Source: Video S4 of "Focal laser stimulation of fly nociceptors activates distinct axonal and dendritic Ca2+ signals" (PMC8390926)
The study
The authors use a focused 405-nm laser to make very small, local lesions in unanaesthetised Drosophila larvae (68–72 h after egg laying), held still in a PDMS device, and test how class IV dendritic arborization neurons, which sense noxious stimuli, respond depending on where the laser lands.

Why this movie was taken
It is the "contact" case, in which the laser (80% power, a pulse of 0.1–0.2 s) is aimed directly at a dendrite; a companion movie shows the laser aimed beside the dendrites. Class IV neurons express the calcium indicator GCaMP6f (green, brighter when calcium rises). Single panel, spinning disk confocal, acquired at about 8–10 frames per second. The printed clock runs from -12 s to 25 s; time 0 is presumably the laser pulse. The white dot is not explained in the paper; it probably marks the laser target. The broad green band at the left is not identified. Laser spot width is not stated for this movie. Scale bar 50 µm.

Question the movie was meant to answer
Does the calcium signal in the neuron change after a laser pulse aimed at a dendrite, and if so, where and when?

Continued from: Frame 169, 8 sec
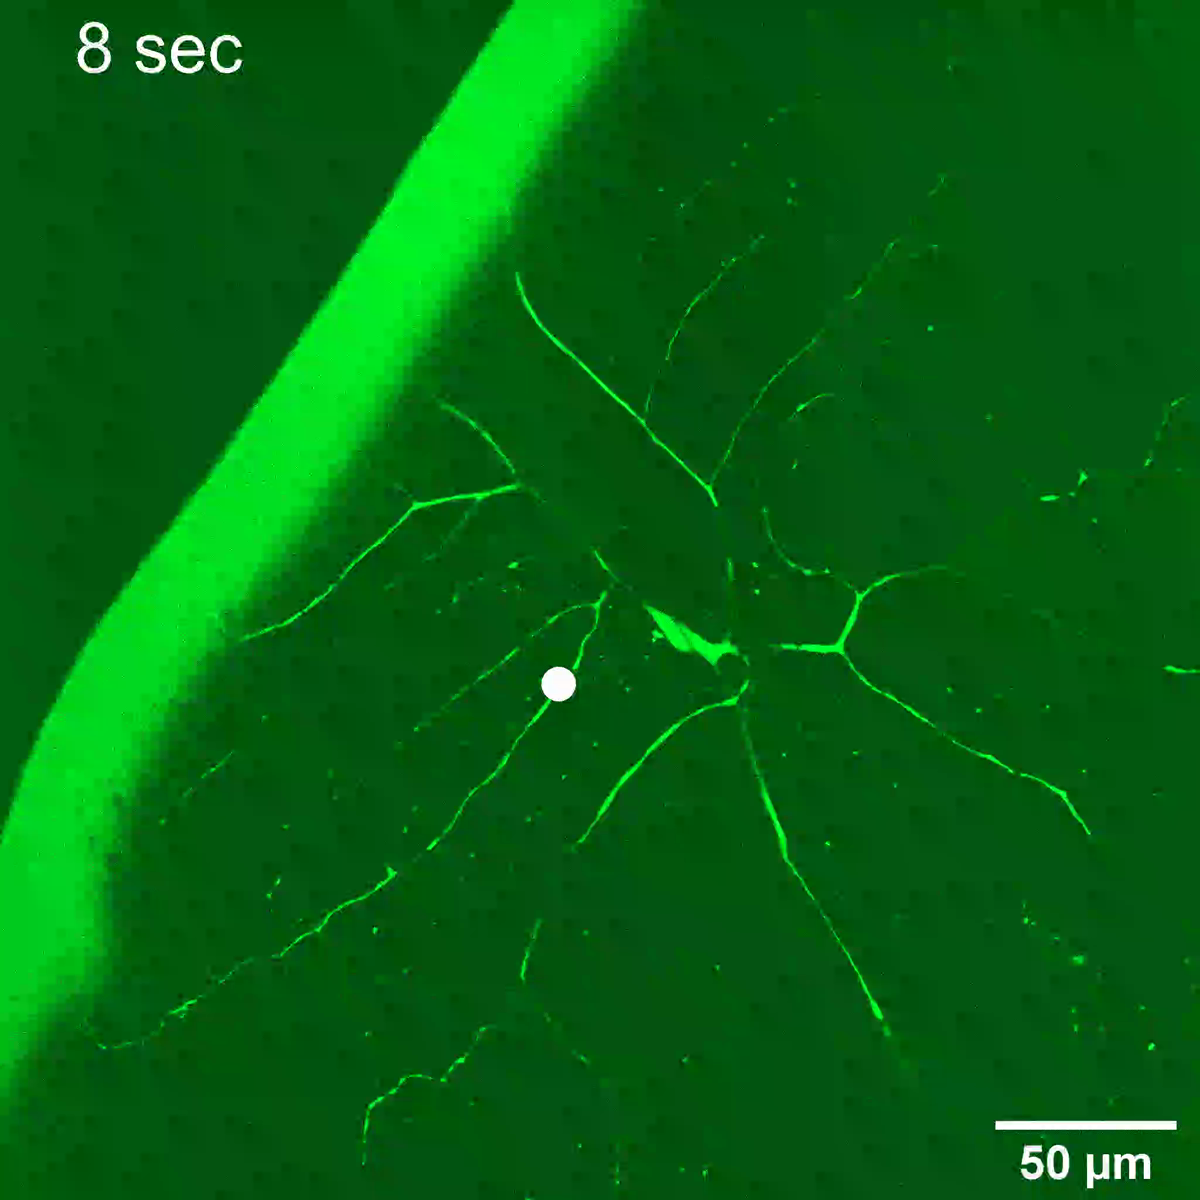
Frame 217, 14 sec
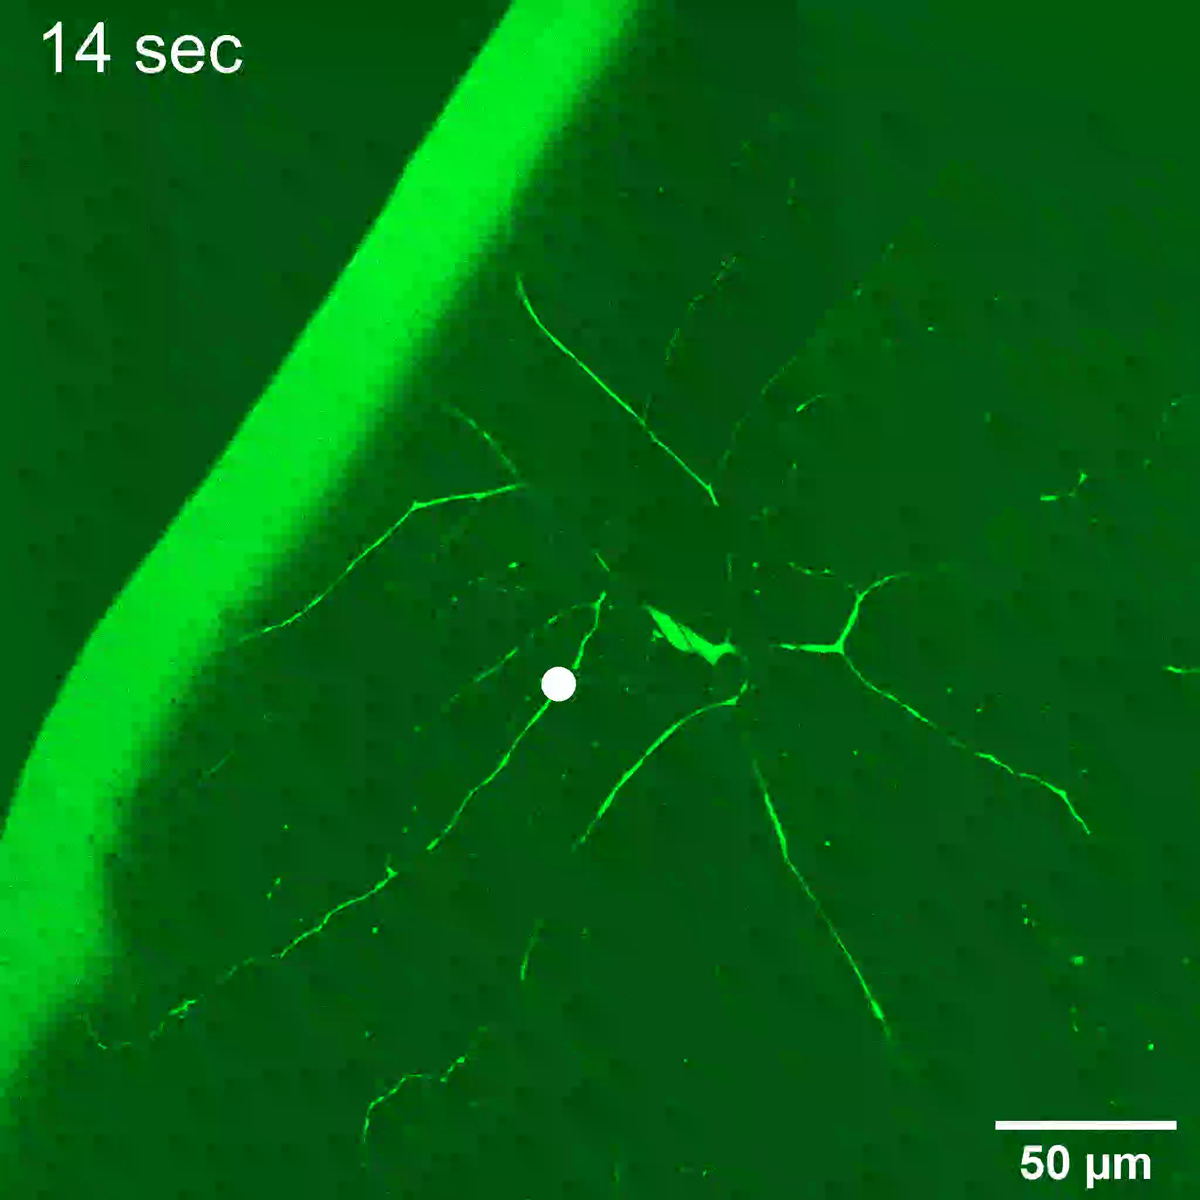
Recovery now differs between the injured branch and the rest of the neuron. Over these six seconds uninjured fine branches fade in stages to about a third of their 1-second brightness, the links from the soma weaken, and even thicker branches narrow slightly, so clearance by pumps and exchangers outpaces calcium entry there. The targeted branch behaves otherwise. Beyond the mark it brightens back to nearly its 1-second level by about 10 s, while its sibling from the same fork and the isolated forked dendrite barely change, and only then does it fade.

Because the rise is confined to the injured branch, lost image detail or refocusing of the whole field is an unlikely cause. Calcium may be leaking in at a damaged membrane and spreading outward, or injury may be holding local channels open; the movie does not separate these. At 14 s the stretch within about 40 µm beyond the mark still holds some nine-tenths of its 1-second brightness, and the far end about half.

The soma and thick dendrite bases stay bright, probably because they hold more indicator and clear calcium more slowly. The targeted branch shows no beading, and branch points hold their positions, so movement is an unlikely cause.

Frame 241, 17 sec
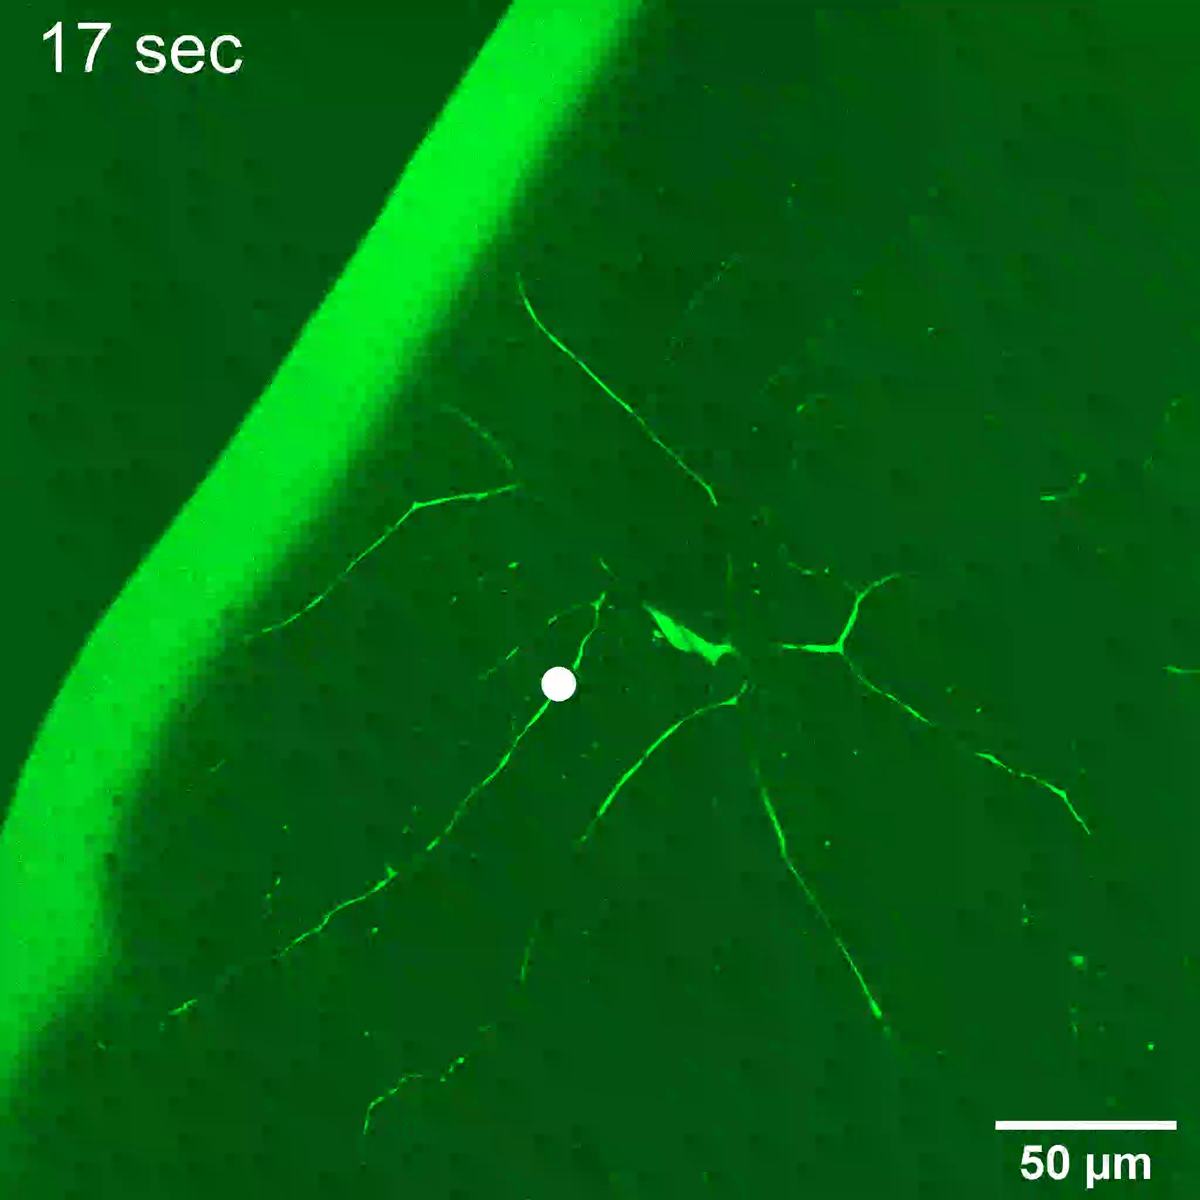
The neuron's calcium is still falling slowly toward rest in most of the arbor, as pumps and exchangers continue to outpace entry. Main dendrites on several sides of the soma become thinner and dimmer, and the faintest branches beyond the soma nearly vanish. Compression still makes the loss look stepwise. Yet the last dimming comes while fine grain in the body-edge band is preserved or even sharper, so lost image detail explains it less well than it did the earlier drops. Photobleaching could contribute a little.

The injured branch is the clear exception. Just beyond the mark it keeps almost nine-tenths of its 1-second brightness, whereas its sibling from the same fork is down to about a fifth. The excess shrinks with distance: the far end of the targeted branch has dropped to about a third. A gradient centred on the wound fits slow recovery or continued calcium entry at the injury, rather than general incomplete recovery. The visible loss at the far tip accompanies fading of uninjured tips, so it is probably falling calcium rather than retraction or degeneration. Branch points have not shifted.

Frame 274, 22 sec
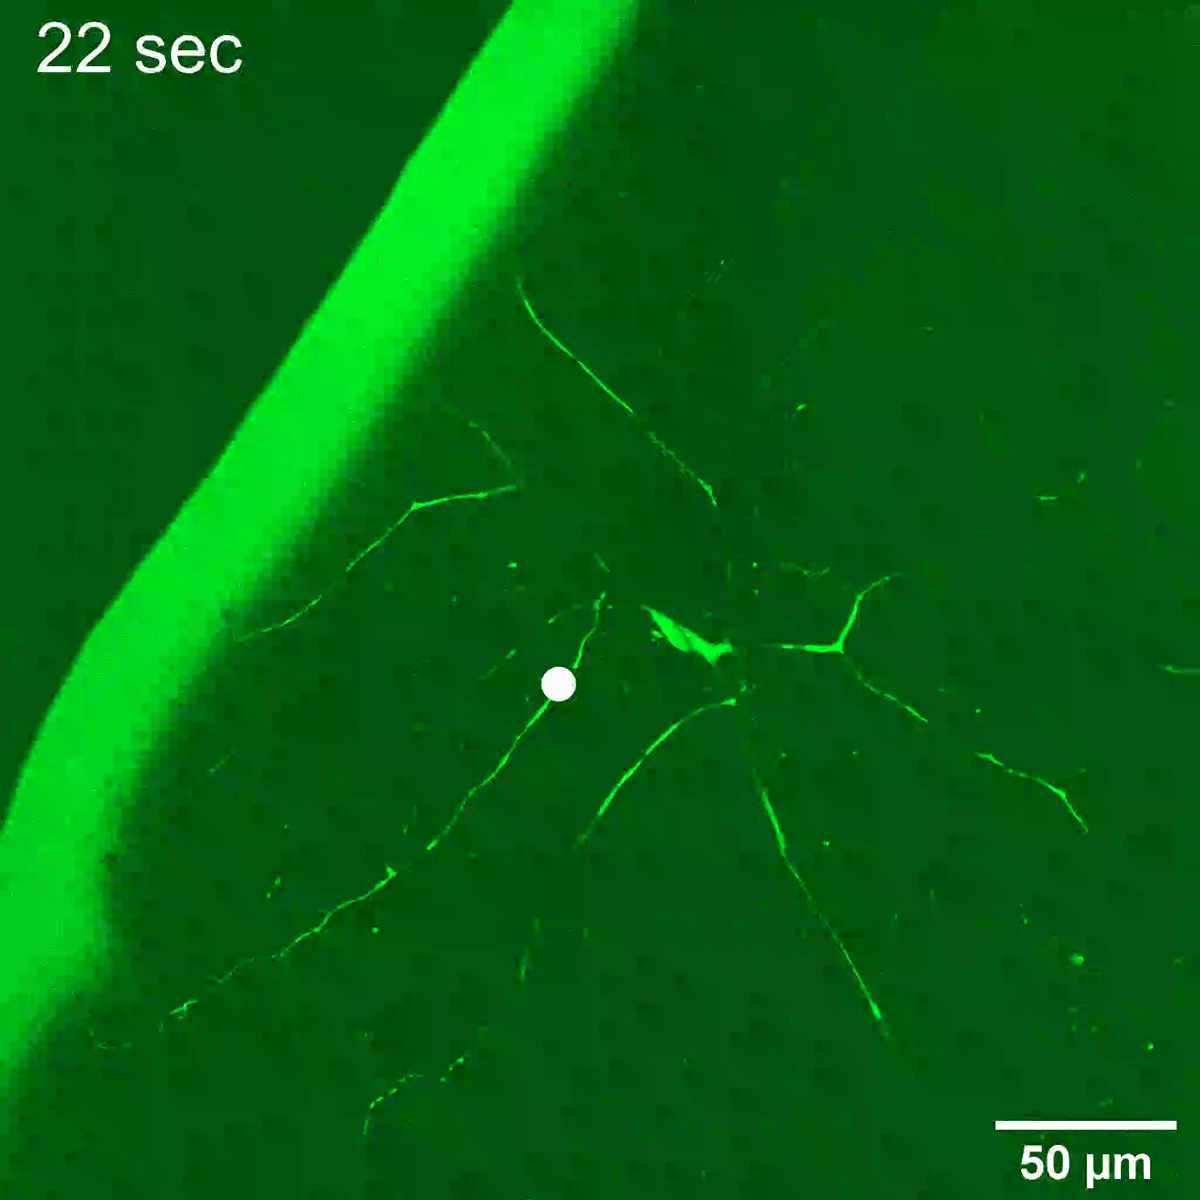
The neuron's calcium falls only slightly over these five seconds: the soma and thick dendrite bases stay nearly steady, while several uninjured dendrites lose a little more. Entry and clearance are probably close to balance there, or the remaining decline is too slow to separate from image flicker. The probable axon also stays well above its resting brightness. Continued low-rate firing or slow extrusion could sustain this tail, but GCaMP6f cannot distinguish them.

Just beyond the mark the targeted branch holds about 85% of its 1-second brightness, while the sibling fades to below a fifth. A raised level that hardly decays for this long suggests that calcium keeps entering near the wound or is cleared poorly there. A lasting change in the indicator or membrane caused by the laser is also possible, although this stretch did not stand out in the first few tenths of a second after the flash. The branch remains traceable on both sides of the mark for well over 100 µm, without beading. About 22 seconds is too early to exclude later degeneration, and a small cut could still lie beneath the mark.

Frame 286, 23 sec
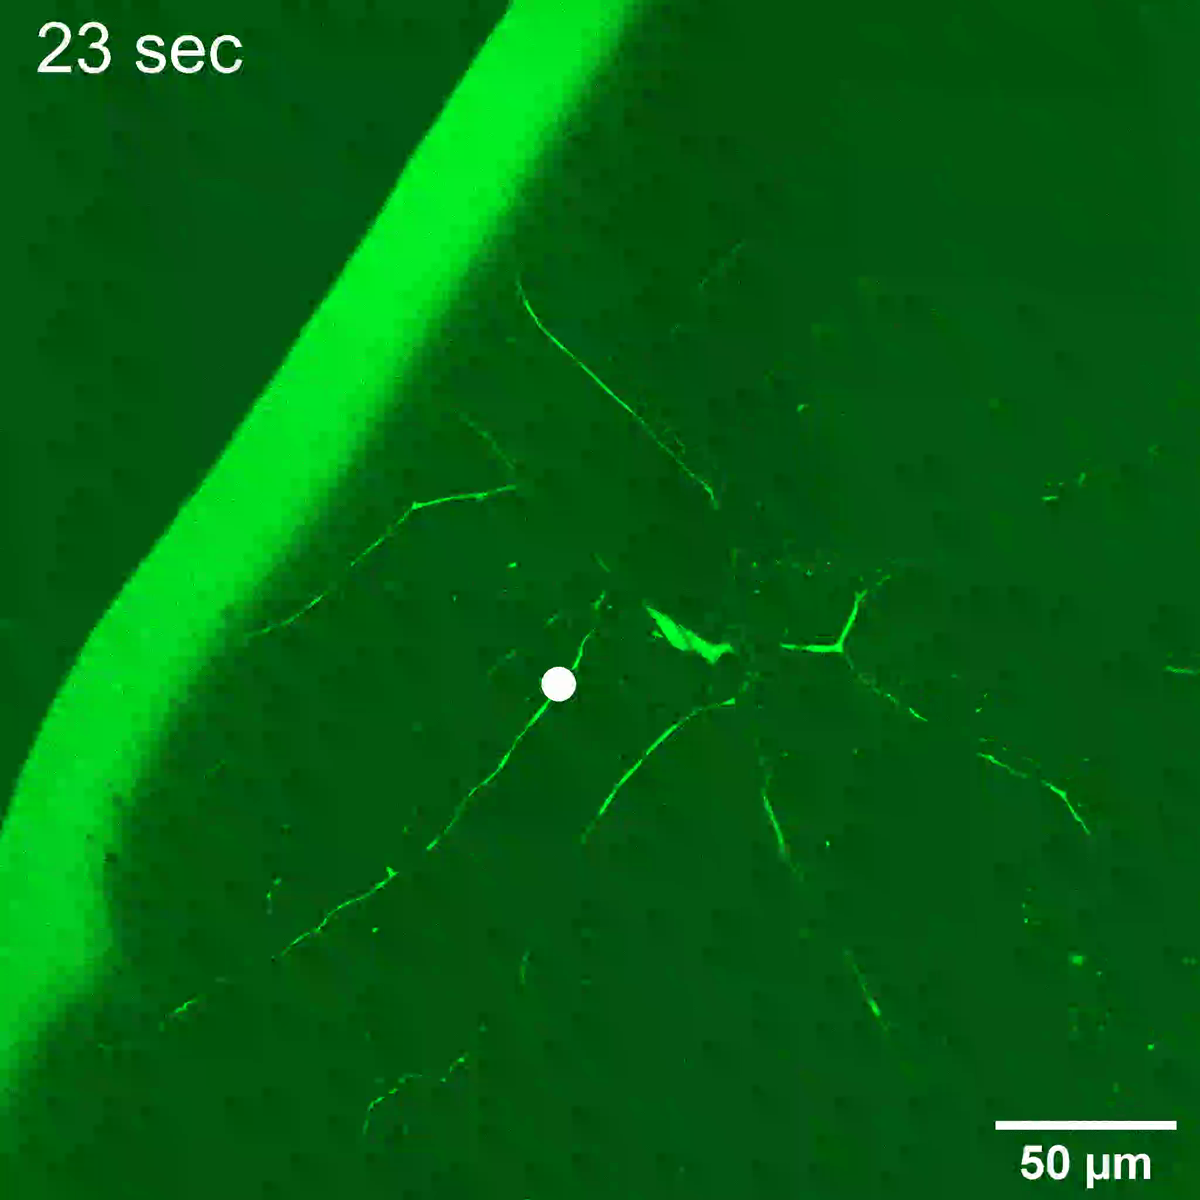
The neuron shows no clear further calcium change over this second. The soma, the thick dendrite bases and the targeted branch just beyond the mark keep nearly the same brightness, so calcium entry and clearance are probably still close to balance, or the decline is too slow to see.

Some thinner stretches do drop out: the link from the soma toward the branching dendrite opposite the target, about 25 µm in the middle of the straight process that is probably the axon, and part of the targeted branch's far end. They go in one early step and then hold, which fits lost image detail better than pumps clearing calcium gradually, though a small real fall may have pushed these dim segments below visibility. The axon and the targeted branch both remain visible beyond their gaps, so neither has retracted from its tip. Because the uninjured axon breaks up in the same way, the gap in the targeted branch is not evidence of degeneration.

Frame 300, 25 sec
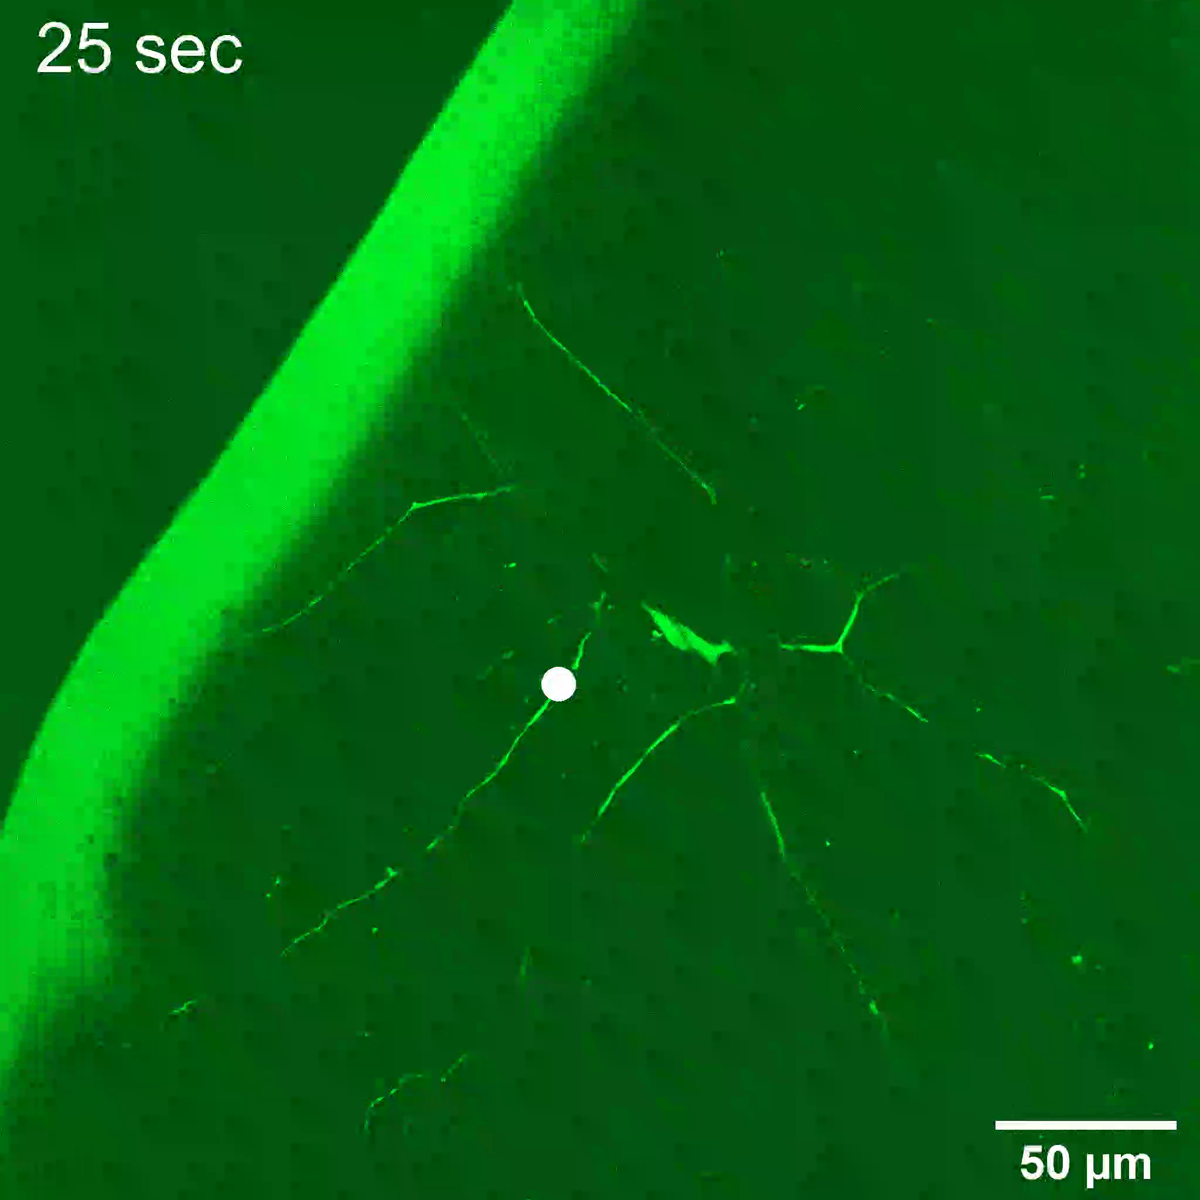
The neuron's calcium changes little over these last two seconds, so entry and clearance are probably still close to balance, or the decline is too slow to see. The soma and thick dendrite bases stay nearly steady. The gap in the probable axon fills in without the soma brightening, which supports reading that gap at 23 seconds as lost image detail; the axon then dims again, as do a few other thin branches, but no more than earlier flicker.

At 25 seconds the stretch of targeted branch just beyond the mark still holds about 85% of its 1-second brightness and its far end about a quarter, while the sibling is down to a tenth. The lasting excess is therefore centred on the wound. The neuron has answered a contact lesion with a fast rise that appeared in the probable axon first and across the arbor a few tenths of a second later. Most dendrites have slowly moved back toward rest, but the injured branch has not recovered. It shows no beading, and the dendritic arbor has not shifted, but a small cut under the mark or later degeneration cannot be excluded.

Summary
A class IV neuron spreads sensory dendrites beneath the larval epidermis and, in other work, converts noxious stimuli into depolarization, calcium entry and axonal spikes. GCaMP6f shows only the calcium.

From -12 s until just before the flash at 0 s, the neuron rested: the soma and a few thick segments were visible, with no sustained rise. About 0.1 s after the flash, a straight, unbranched process leaving the soma, probably the axon, brightened while the dendrites were still no brighter than at rest. Some 0.3–0.4 s later, dendrites on every side of the soma rose together, including both sides of the target. Diffusion from a wound could not cover that distance so quickly, so depolarization probably opened voltage-gated calcium channels throughout the arbor; in other work, injury to class IV dendrites raises calcium through L- and T-type channels (PMC11379402).

The signal then declined unevenly over many seconds, presumably as pumps and exchangers gained on entry. Thin uninjured branches fell to about a tenth of their 1-second brightness by 25 s. The targeted branch instead brightened again between about 7 and 10 s and stayed high close to the wound. The arbor neither fragmented nor shifted visibly.

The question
Yes. After the pulse aimed at one dendrite, calcium rises first in the probable axon, then across the visible arbor and soma. The last resting frame, the frames 0.1 and 0.5 s after the flash, and 1 s show this sequence; 8 s and 25 s show the slow, partial return. In the companion movie of the same neuron, with the laser aimed beside the dendrites, only the axon-like process clearly brightens and the dendrites stay at rest, so the arbor-wide rise goes with direct contact.

The answer is partial for exact timing, because glare and lost image detail hide the onset and the mark covers the target. The soma changes less than the thin dendrites, perhaps because its display is partly saturated. A membrane tear, heat and light cannot be separated in this single trial, and neither severing nor spiking is shown. Compression makes short delays and decay steps approximate.

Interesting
1. Recovery is slowest at the wound. At 25 s the 40 µm just beyond the mark keeps about 85% of its 1-second brightness, the far end about a quarter, and the uninjured sibling from the same fork about a tenth. Continued leak or poor local clearance would explain the gradient. Fairly sure of the pattern, unsure of the cause; a lasting laser effect on the indicator is possible. Test: raw ΔF/F with a calcium-insensitive marker, repeated trials and calcium-free saline.

2. The axon seems to lead the dendrites, as if spikes start before dendritic calcium channels open. Moderate confidence, from one trial with the flash hiding the onset. Test: label the axon, image faster, and block spiking or L-type channels.

3. A forked dendrite separated from the visible arbor, beyond the target from the soma, rises and decays in step with the sibling branch. It probably joins this neuron out of focus, but could belong to a neighbour that also responds. Low confidence on identity. Test: single-cell labelling and volumetric imaging.

4. The dendrites stay still despite the strong calcium rise, and only the axon-like process drifts sideways by about 1.5 µm from around 4 to 7 s. In a companion movie of another larva, the body wall moved within about half a second. Confinement or weak output may explain the stillness here. Test: record axon spikes and muscle calcium together.

